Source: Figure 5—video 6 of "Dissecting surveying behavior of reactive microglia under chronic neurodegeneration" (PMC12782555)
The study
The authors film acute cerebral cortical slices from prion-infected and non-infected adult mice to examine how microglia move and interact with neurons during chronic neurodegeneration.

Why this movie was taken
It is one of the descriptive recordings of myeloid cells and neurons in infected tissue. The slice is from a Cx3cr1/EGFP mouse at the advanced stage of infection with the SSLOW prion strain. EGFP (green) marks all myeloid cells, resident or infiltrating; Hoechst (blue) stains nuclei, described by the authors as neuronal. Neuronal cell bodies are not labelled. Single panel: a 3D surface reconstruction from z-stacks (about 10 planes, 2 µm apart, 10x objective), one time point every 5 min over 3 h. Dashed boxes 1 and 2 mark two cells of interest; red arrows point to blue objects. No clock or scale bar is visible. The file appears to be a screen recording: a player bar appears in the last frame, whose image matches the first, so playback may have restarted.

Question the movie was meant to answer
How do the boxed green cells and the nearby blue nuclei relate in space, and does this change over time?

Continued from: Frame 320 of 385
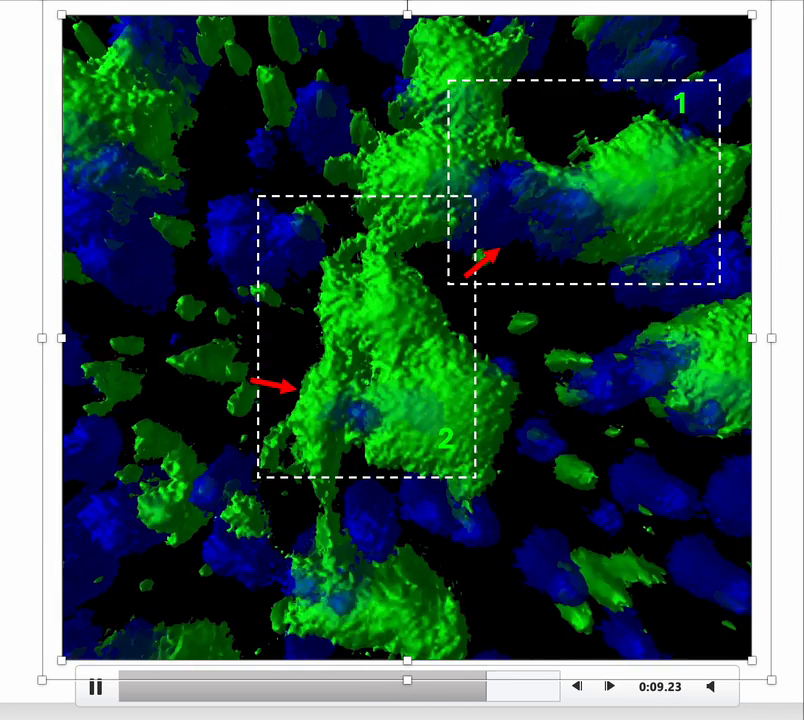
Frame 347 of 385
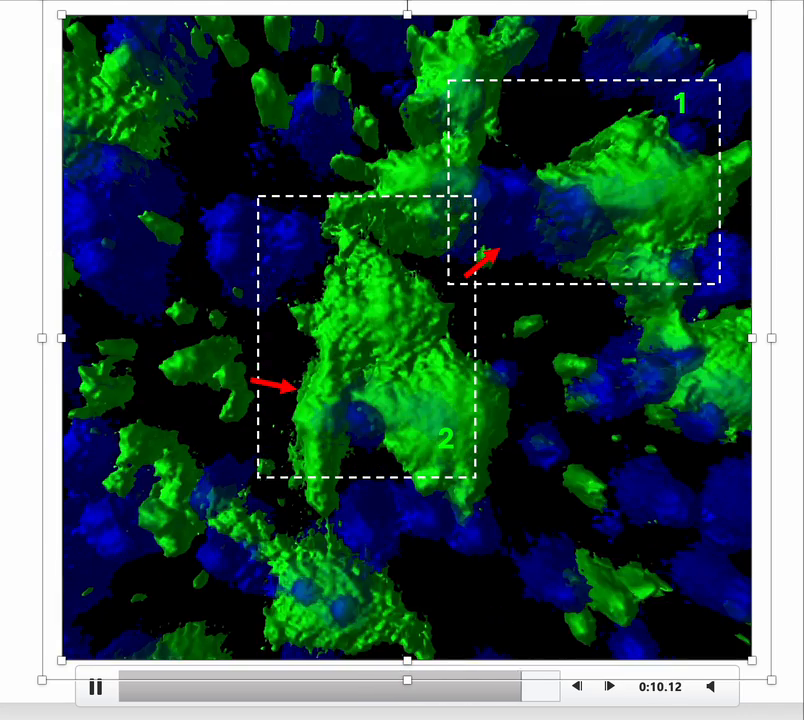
The reactive myeloid cells swap partners again, and cell 1 now gains a broad contact with another myeloid cell. As the bridge above the gap nucleus breaks, EGFP fills the space between cell 1 and the cell below it, first as a faint patch, then as a thick column, along the side where that cell had reached it briefly before. Loss on one flank with gain on the other fits local actomyosin retraction and actin-driven protrusion, although the faint start means rising EGFP at the threshold could contribute.

The tail reaching the newcomer below cell 2 thickens, thins and snaps, leaving a blunt end. The newcomer narrows while a process toward a neighbouring nucleus, partly assembled from a previously separate piece, joins it. The two Hoechst bodies that the spindle-shaped neighbour had left show through the newcomer's surface again. They have stayed in place since before it arrived, so they are probably nuclei it has spread over rather than its own.

Cell 2's upper link also parts, until the formerly arched cell spreads back toward its tip. The Hoechst object becomes abruptly more exposed at the end, which weakens the case for progressive engulfment. However, Hoechst surfaces enlarge across the tissue at the same step, so margin retreat need not explain all of it.

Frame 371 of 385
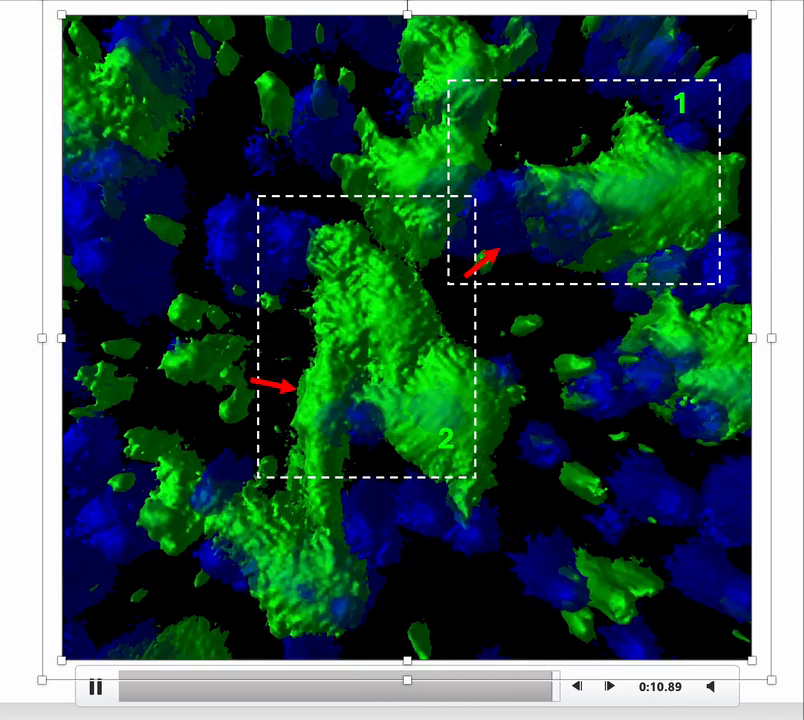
The reactive myeloid cells undo some of the contacts they had just made and remake others, so the exchange of partners continues to the end without settling into stable attachment. Cell 1's column to the cell below thins, holds for several steps, then breaks. On its other side, cell 1 spreads along the upper edge of the flank nucleus, while small EGFP fragments above the gap nucleus suggest a bridge only partly rebuilt, or hovering at the threshold.

The formerly arched cell draws back from cell 2, then repeatedly extends and shortens a process beside another nucleus. Cell 2's freed end rounds up and leans onto a neighbouring nucleus. Below, the tail re-forms as a thin strand, frays, then joins the newcomer broadly. The newcomer meanwhile broadens its thin process into a wide sheet that spreads over parts of two neighbouring nuclei, and draws in its opposite side. This is probably actin-driven protrusion at one end with actomyosin contraction at the other, and the two Hoechst bodies beneath it stay in place. The Hoechst object at cell 2 keeps a broad exposed area, without evidence of uptake.

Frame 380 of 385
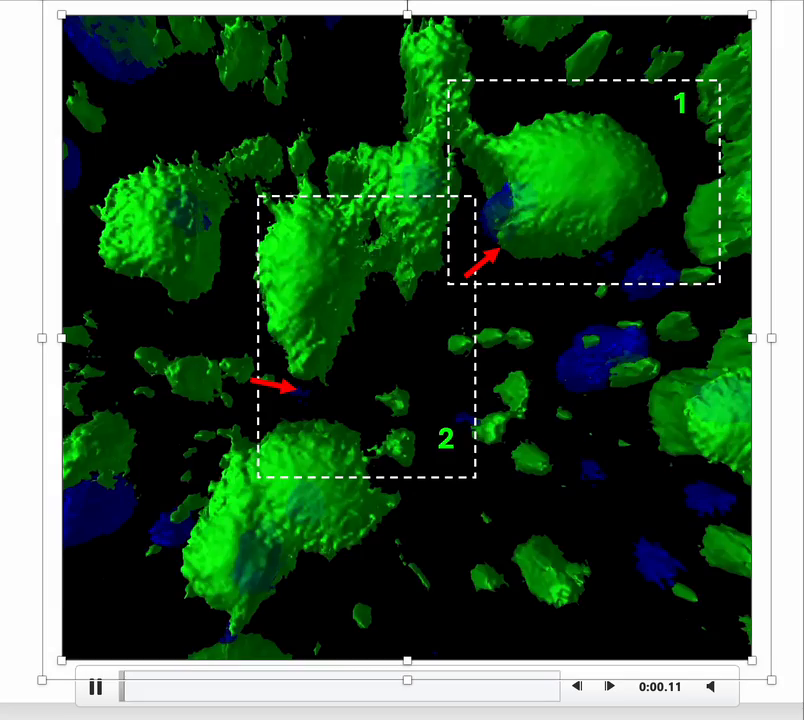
The myeloid cells do not abruptly reverse their remodelling here. Their surfaces stay unchanged while the recording reaches its end, then return to the opening state as the player clock resets to the start, so the sudden rounding of cell 1, the separation below cell 2 and the loss of many nuclei are not cell behaviour.

Side by side, the two ends of the series show the net outcome. Cell 1 goes from a smooth dome to a broader, jagged body but still borders Hoechst-stained nuclei at its flank. Cell 2 goes from a teardrop pointing at the Hoechst object to part of an EGFP-positive arch around it, and the object, tiny at first, is now the size of a nucleus. Contact is thus gained or kept, probably through actin-driven reshaping with little net migration, but enclosure and uptake remain unproven. Visible Hoechst grows from about 4% to 25% of the field while EGFP stays near 35%. The same rise occurs in the study's non-infected slice, so it is probably dye penetration rather than disease or retreating myeloid cells. Some early "uncovering" of nuclei that I attributed to retraction is therefore nuclear signal crossing the threshold.

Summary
Reactive microglia, perhaps with infiltrating myeloid cells, press broad extensions against nearby cells and withdraw them, probably through actin-driven protrusion and actomyosin retraction. In healthy hippocampal slices, microglial surveillance needs the actin-branching Arp2/3 complex (PMC12993954), but nothing here reports actin. Timing is uncertain: the player runs through about 99 steps, which means roughly 8 h at one volume per 5 min, or under 2 min per volume if the series lasts 3 h. At the start, cell 1 borders a flank nucleus, while cell 2 points toward a small Hoechst object. By step 14 (frame 90), cell 2 has reached across that object and met the dome-shaped mass beyond, and the left-hand neighbour has pulled clear of a nucleus. By steps 16-19 (to frame 107), the object, now nucleus-sized, is mostly overlapped. Around step 33 (frame 153), a spindle-shaped neighbour begins to part from this mass, but the dome itself never separates from cell 2. From then on, processes touch and leave nuclei within a few steps. By step 83 (frame 320), a third cell joins below, and cell 2's upper link thins. Some late contacts, including cell 1's column to another cell, break, while the third cell spreads over two more nuclei. Nuclei mostly drift with the tissue, while myeloid cytoplasm does the moving. The reset at frame 380 is playback restarting.

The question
Partly answered. Cell 1 stays beside its flank nucleus, overlapping part of it, throughout, with its edge advancing and retreating and its bridge above the next nucleus breaking and re-forming repeatedly. Cell 2 changes more: a gap separates it from the Hoechst object at first; by frames 60-90 it overlaps part of it, leaving about a third uncovered. From frames 97 to 160 about a tenth or less is uncovered; then the exposed patch grows again, and the object ends in a cleft between two EGFP arms. Contact is therefore maintained in one case and gained, then loosened, in the other. Engulfment is not shown: surfaces overlap in projection, neuronal bodies are unlabelled, and Hoechst does not identify neurons. Visible Hoechst grows about sixfold while EGFP area stays level, and it also grows in the non-infected slice, so some apparent exposure is dye detection. About two thirds of newly visible Hoechst area appears over empty background rather than from under EGFP.

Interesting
1. The left-hand myeloid cell overlaps a nucleus in frame 1, but leaves one behind by frame 90, about 14 steps later. It may have released a neighbour after partial wrapping. Two more nuclear sites under the mass beyond cell 2 are later uncovered the same way, and the third cell then spreads over one of them. Moderate confidence in withdrawal, low in release, since nuclear identity and depth are uncertain. Test: label neuronal membranes and nuclei, and image at higher axial resolution.

2. Myeloid cells repeatedly join and part around the same nuclei. Several may be responding to one target, or simply colliding while probing. High confidence that contacts change, although thin bridges may reflect thresholding; low confidence in attraction. Test: give individual cells different labels, compare contact times with randomised positions, and block P2Y12.

3. The object at cell 2 is not a small body: beneath EGFP it is nucleus-sized by about frame 97. From frame 130 the covered Hoechst signal lengthens, and it later resolves into a second, fully covered body that moves away with the dome. The first could be a neuron's nucleus held at the surface and the second the myeloid cell's own. High confidence in size, moderate in two bodies, low in identity. Test: stain the same site for NeuN, a myeloid nuclear marker such as PU.1, and CD68 after imaging.

